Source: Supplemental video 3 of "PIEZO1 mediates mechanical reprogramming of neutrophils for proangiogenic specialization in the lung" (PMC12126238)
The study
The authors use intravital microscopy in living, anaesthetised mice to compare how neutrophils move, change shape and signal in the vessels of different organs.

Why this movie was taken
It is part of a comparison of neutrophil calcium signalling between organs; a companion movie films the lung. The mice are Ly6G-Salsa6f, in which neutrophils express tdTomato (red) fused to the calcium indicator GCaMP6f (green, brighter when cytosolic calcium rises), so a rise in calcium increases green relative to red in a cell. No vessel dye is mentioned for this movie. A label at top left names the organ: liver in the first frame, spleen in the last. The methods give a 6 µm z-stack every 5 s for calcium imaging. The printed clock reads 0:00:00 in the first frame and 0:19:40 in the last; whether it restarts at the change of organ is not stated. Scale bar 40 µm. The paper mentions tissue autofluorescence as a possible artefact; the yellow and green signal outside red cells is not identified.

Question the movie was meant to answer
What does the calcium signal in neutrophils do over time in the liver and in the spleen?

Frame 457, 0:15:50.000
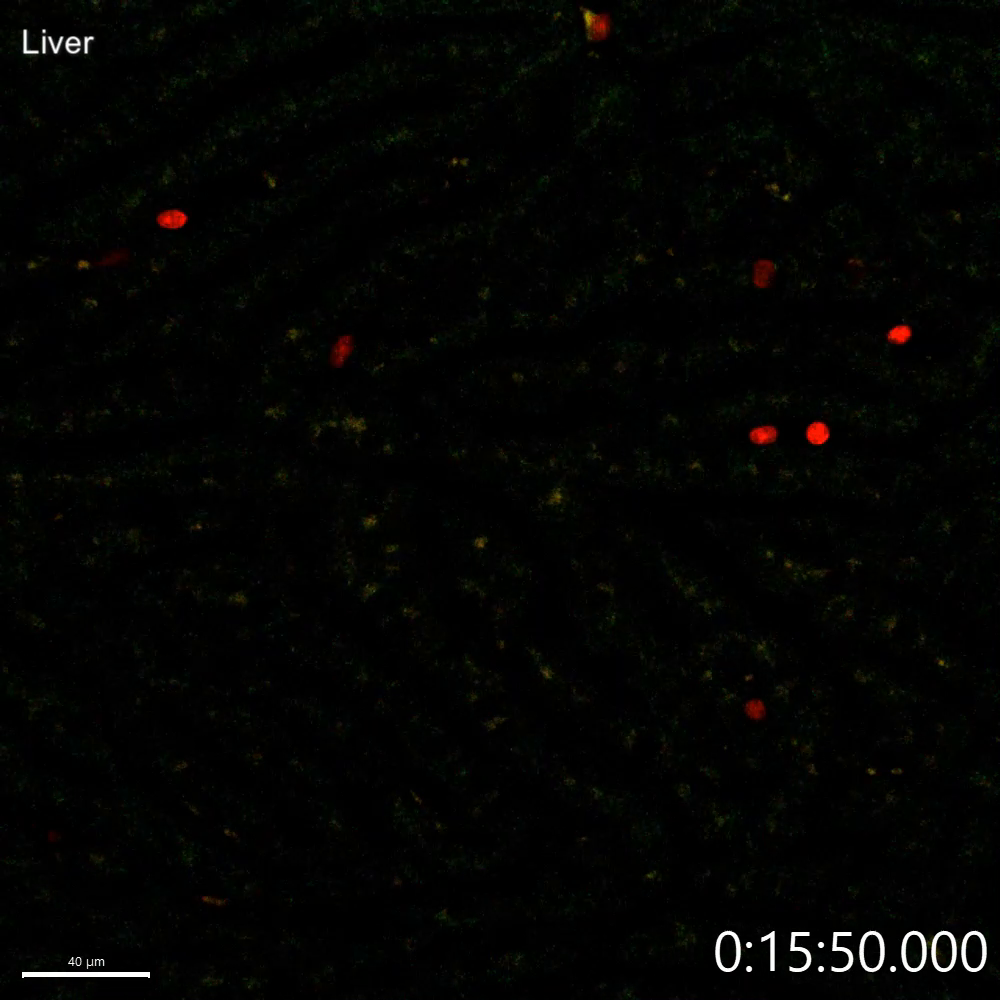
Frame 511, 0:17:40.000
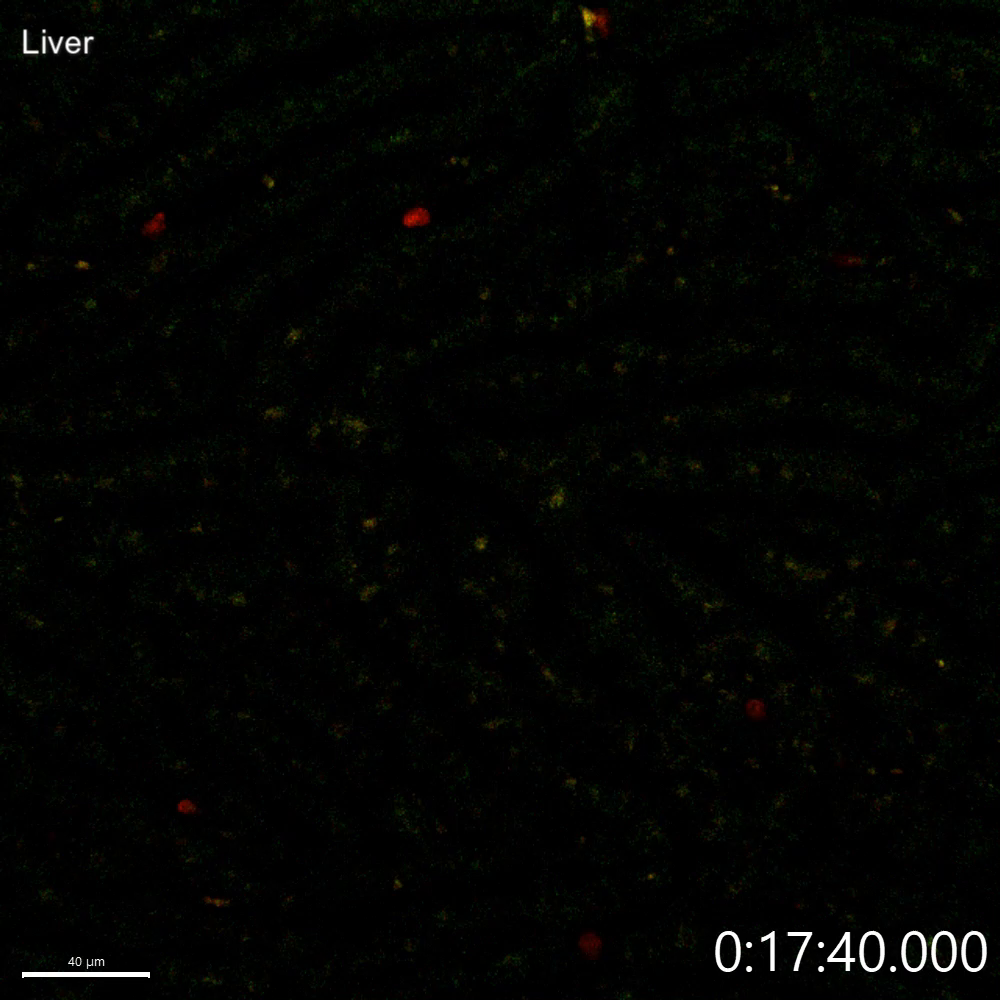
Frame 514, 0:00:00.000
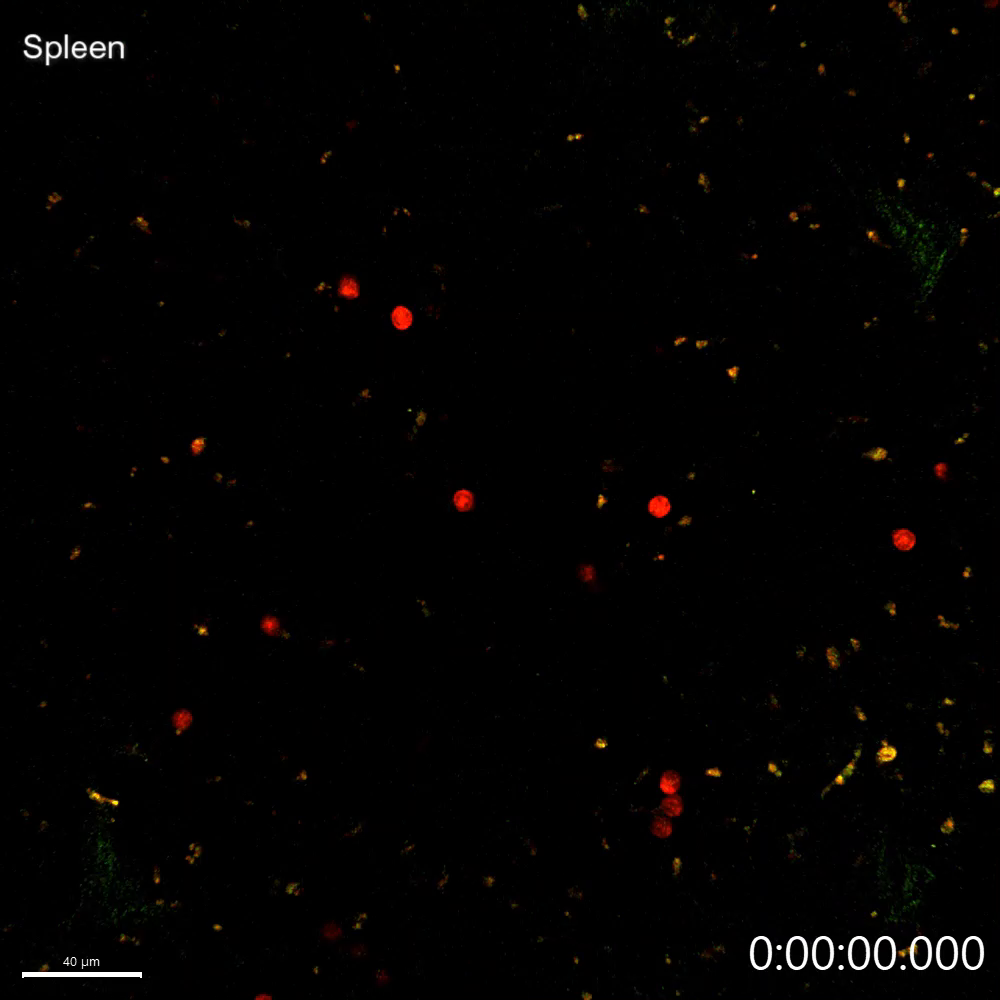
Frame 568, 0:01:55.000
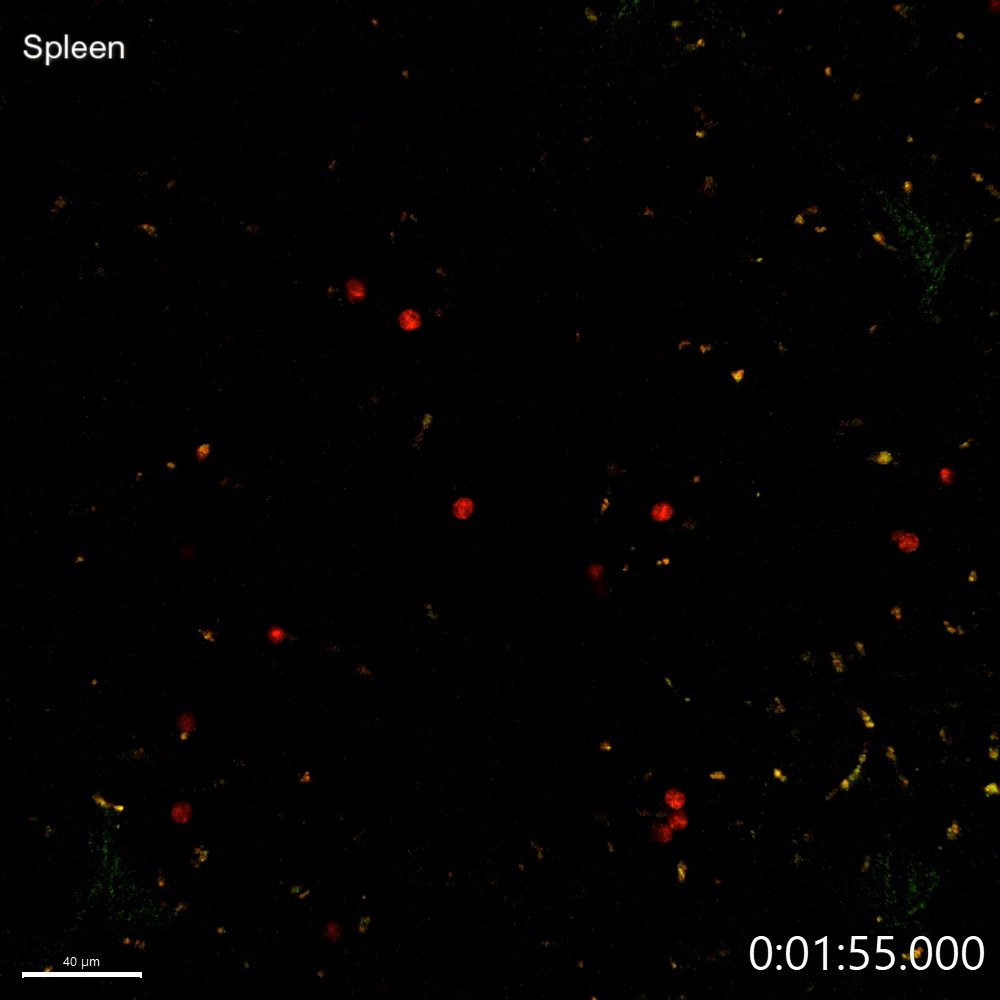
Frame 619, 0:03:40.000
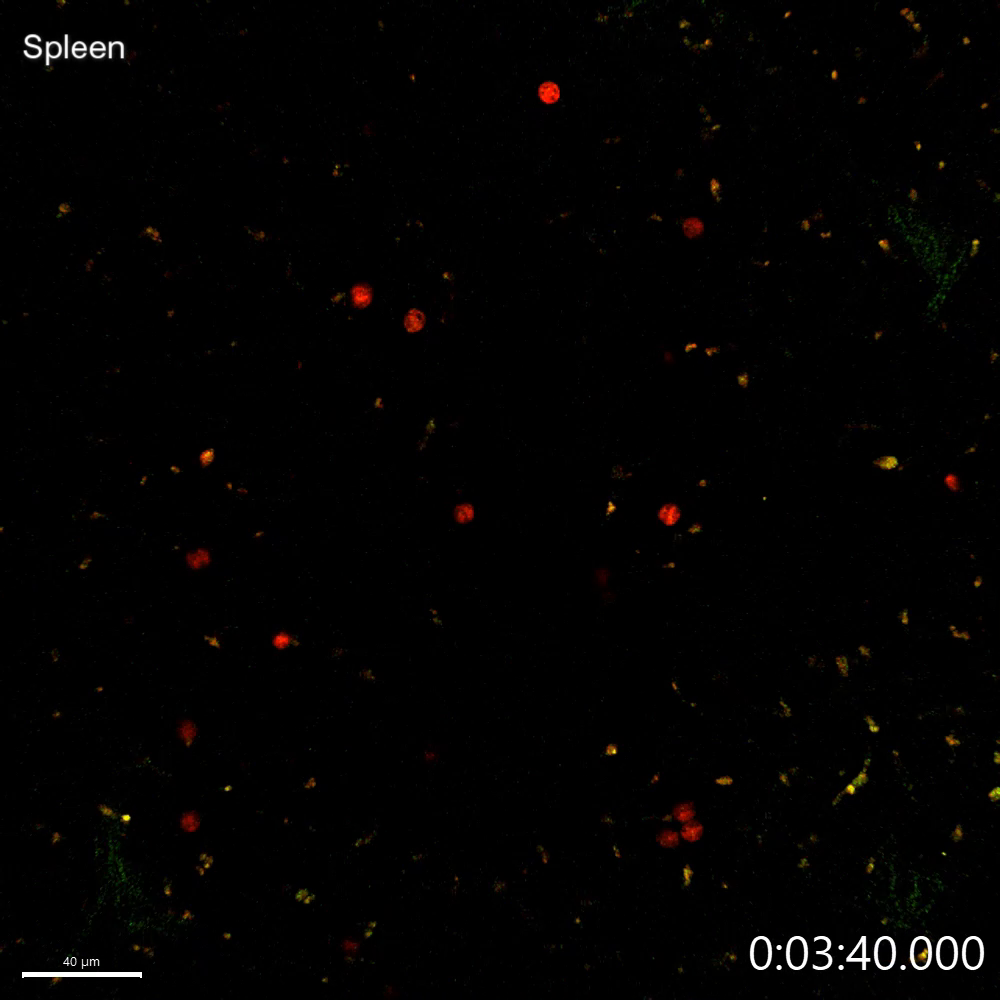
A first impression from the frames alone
Two of the three splenic calcium signals fall in the first 30 s of the spleen recording. Seen in frames and notes: the trio cell jumps about eightfold at 0:10, and the strand cell is calcium-high at 0:00 and again at 0:20. Over the next 19 min only one more event is noted, at 11:00, although residents stay in view throughout. If events were spread evenly, two of three in such a short opening window would be unlikely. Inference: the start of scanning, refocusing or a small pressure change on the organ may trigger calcium in susceptible lodged cells, which then adapt. The alternative is chance with n=3, since the strand cell was already high in the first sample. The first liver samples show no similar event, but only two or three cells are present. If real, this affects how baseline calcium rates are counted between organs.

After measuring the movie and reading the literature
Early cluster of rare spleen neutrophil calcium flashes
In one 20-minute film of a mouse spleen, only three neutrophils showed a calcium flash and two of them did so in the first 30 seconds, but three events in one film cannot show that starting the microscope caused them.

The test that matters, flash rate against time since laser onset in several spleens, cannot be run: there is one spleen clip and its pre-scan history is unknown. What follows is what that clip shows.

The events are real. At 0:10 the middle of three touching neutrophils turns from red to yellow between one sample and the next. Its green/red ratio goes from 0.09 to 0.78 and is back near 0.1 by 0:35, while its neighbours stay at about 0.1. The round cell beside the autofluorescent strand is already at 0.69 in the first sample, dips to 0.42, rises to 0.61 at 0:20, and settles on a floor probably raised by an adjoining speck. A third neutrophil, at the top edge, flashes at 11:00. Scanning about 33 red tracks found no fourth flash; the other hits were red cells lying against fixed yellow bodies.

So 2 of 3 flashes fall within 2.4% of the tracked cell time, nominally P = 0.002-0.004. That flatters the claim. The pattern was chosen after viewing, and the strand cell's onset was unseen; without that cell P is 0.05-0.08. The strand cell also leaves the plane by about 1:10, so it could not have reported later events.

Is scan onset the cause? For it: residents at time zero are as bright in red as bright later arrivals, so the field had not been heavily bleached, although a minute of prior scanning would not show. Against it: about 11 of 13 visible neutrophils did not flash at the start, whole-field signal shows no step, and lateral drift is smooth from the first seconds. Other movies do not decide it. Liver shows no flash at its start, but most cells are passing, and its ratio is mildly higher at 30-60 s (median 0.19) than later. In lung, 1 of 5 author arrows appears by about 0:30 and the rest are spread out. In the wild-type lung panel, green cells number about 3 per frame in the first quarter and 0.8 at the end; the Piezo1-deficient panel goes the other way, 0 to 0.5. The trigger is therefore untested, and I judge chance or clip choice likelier.

The paper reports rare spleen signals and plots a low, non-zero share, while its movie legend says there are none. Timing is not treated in the passages read. Spontaneous transients with this reporter are known in lymph-node T cells. What remains new is only the timing in one clip. A modest by-product is that the ratio creeps upward as red bleaches, so a fixed threshold could miscall late cells.

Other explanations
1. Scan-onset (light or heat) trigger, about 13%. For: two of three events within 12 s; residents at t=0 (red up to 159) are no dimmer than bright later arrivals (151 at 203 s, 126 at 448 s), so no heavy prior bleaching. But bleaching is slow (roughly 300-900 s in the brightest cells) and the brightest pixels clip, so a minute or more of earlier scanning is not excluded. Against: most lit residents stay flat; later arrivals do not flash on entering the scanned field, except the top cell about 70 s after it was first tracked. Liver is a weak control because most early cells are passing.
2. Refocusing or pressure disturbance, about 7%. Against: steady lateral drift from the first seconds, about 1.2 px per 25 s, no settling jump. For: the strand cell and the top trio cell both dim within 70-100 s, so slow axial drift is likely; disturbance before frame 1 is not excluded.
3. Local shared cause in the lower right, about 12%; the cells lie about 220 px (roughly 70 µm) apart; untested.
4. Artefact, under 5%. Autofluorescence raises the strand cell's floor, and bleaching makes G/R creep from 0.12 to 0.3-0.4 in some cells, but neither makes a sudden many-fold rise and fall.
5. Sensitivity lost later, low. The 11:00 event was detected. Green loss varies between cells (19 to 14, 19 to 11, 13 to 5), so small late events in dim cells could be missed.

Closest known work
PMC12126238 (source, opened): same movie, rare spleen events; no timing analysis in what I read.
PMC5747518 (opened, nearest in kind): Salsa6f T cells show spontaneous local and cell-wide calcium transients in steady-state lymph node by two-photon, with fixed yellow autofluorescent bodies and a correction for tdTomato bleaching. Same reporter and kind of event; other cell and organ; passages read do not deal with scan onset.
PMC13419584 (opened): Salsa6f neutrophil calcium in inflamed lung capillaries, linked to deformation. Same cell and reporter; not spleen.
PMC5747524 (abstract only): the Salsa6f mouse and T-cell signals.
PMC8089477 (abstract only): splenic resident neutrophils by intravital imaging under E. coli challenge; no calcium in the abstract.
PMC8105372 (abstract only): deliberate infrared stimulation evokes calcium in cortical neurons.
Left as new: only the timing of 2 of 3 rare spleen flashes at the start of one clip. Seven searches found no report of it; that is limited evidence.

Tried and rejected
Plain green-change detection flagged passing red cells, whose green is about 0.1 of red. Static-pixel detection flagged autofluorescent specks because of drift. A liver candidate at 274-287 s was a red cell arriving beside a fixed yellow body. The liver top-edge cell at G/R 0.3-0.48 overlaps a fixed yellow body. High late G/R in dim spleen cells is slow bleaching drift. Two spleen candidates near 265-307 s were merges with specks. The first full script gave no output and was rerun in smaller form. The movie 4 green-blob count and the author-chosen arrows of movie 2 are only coarse checks of timing.

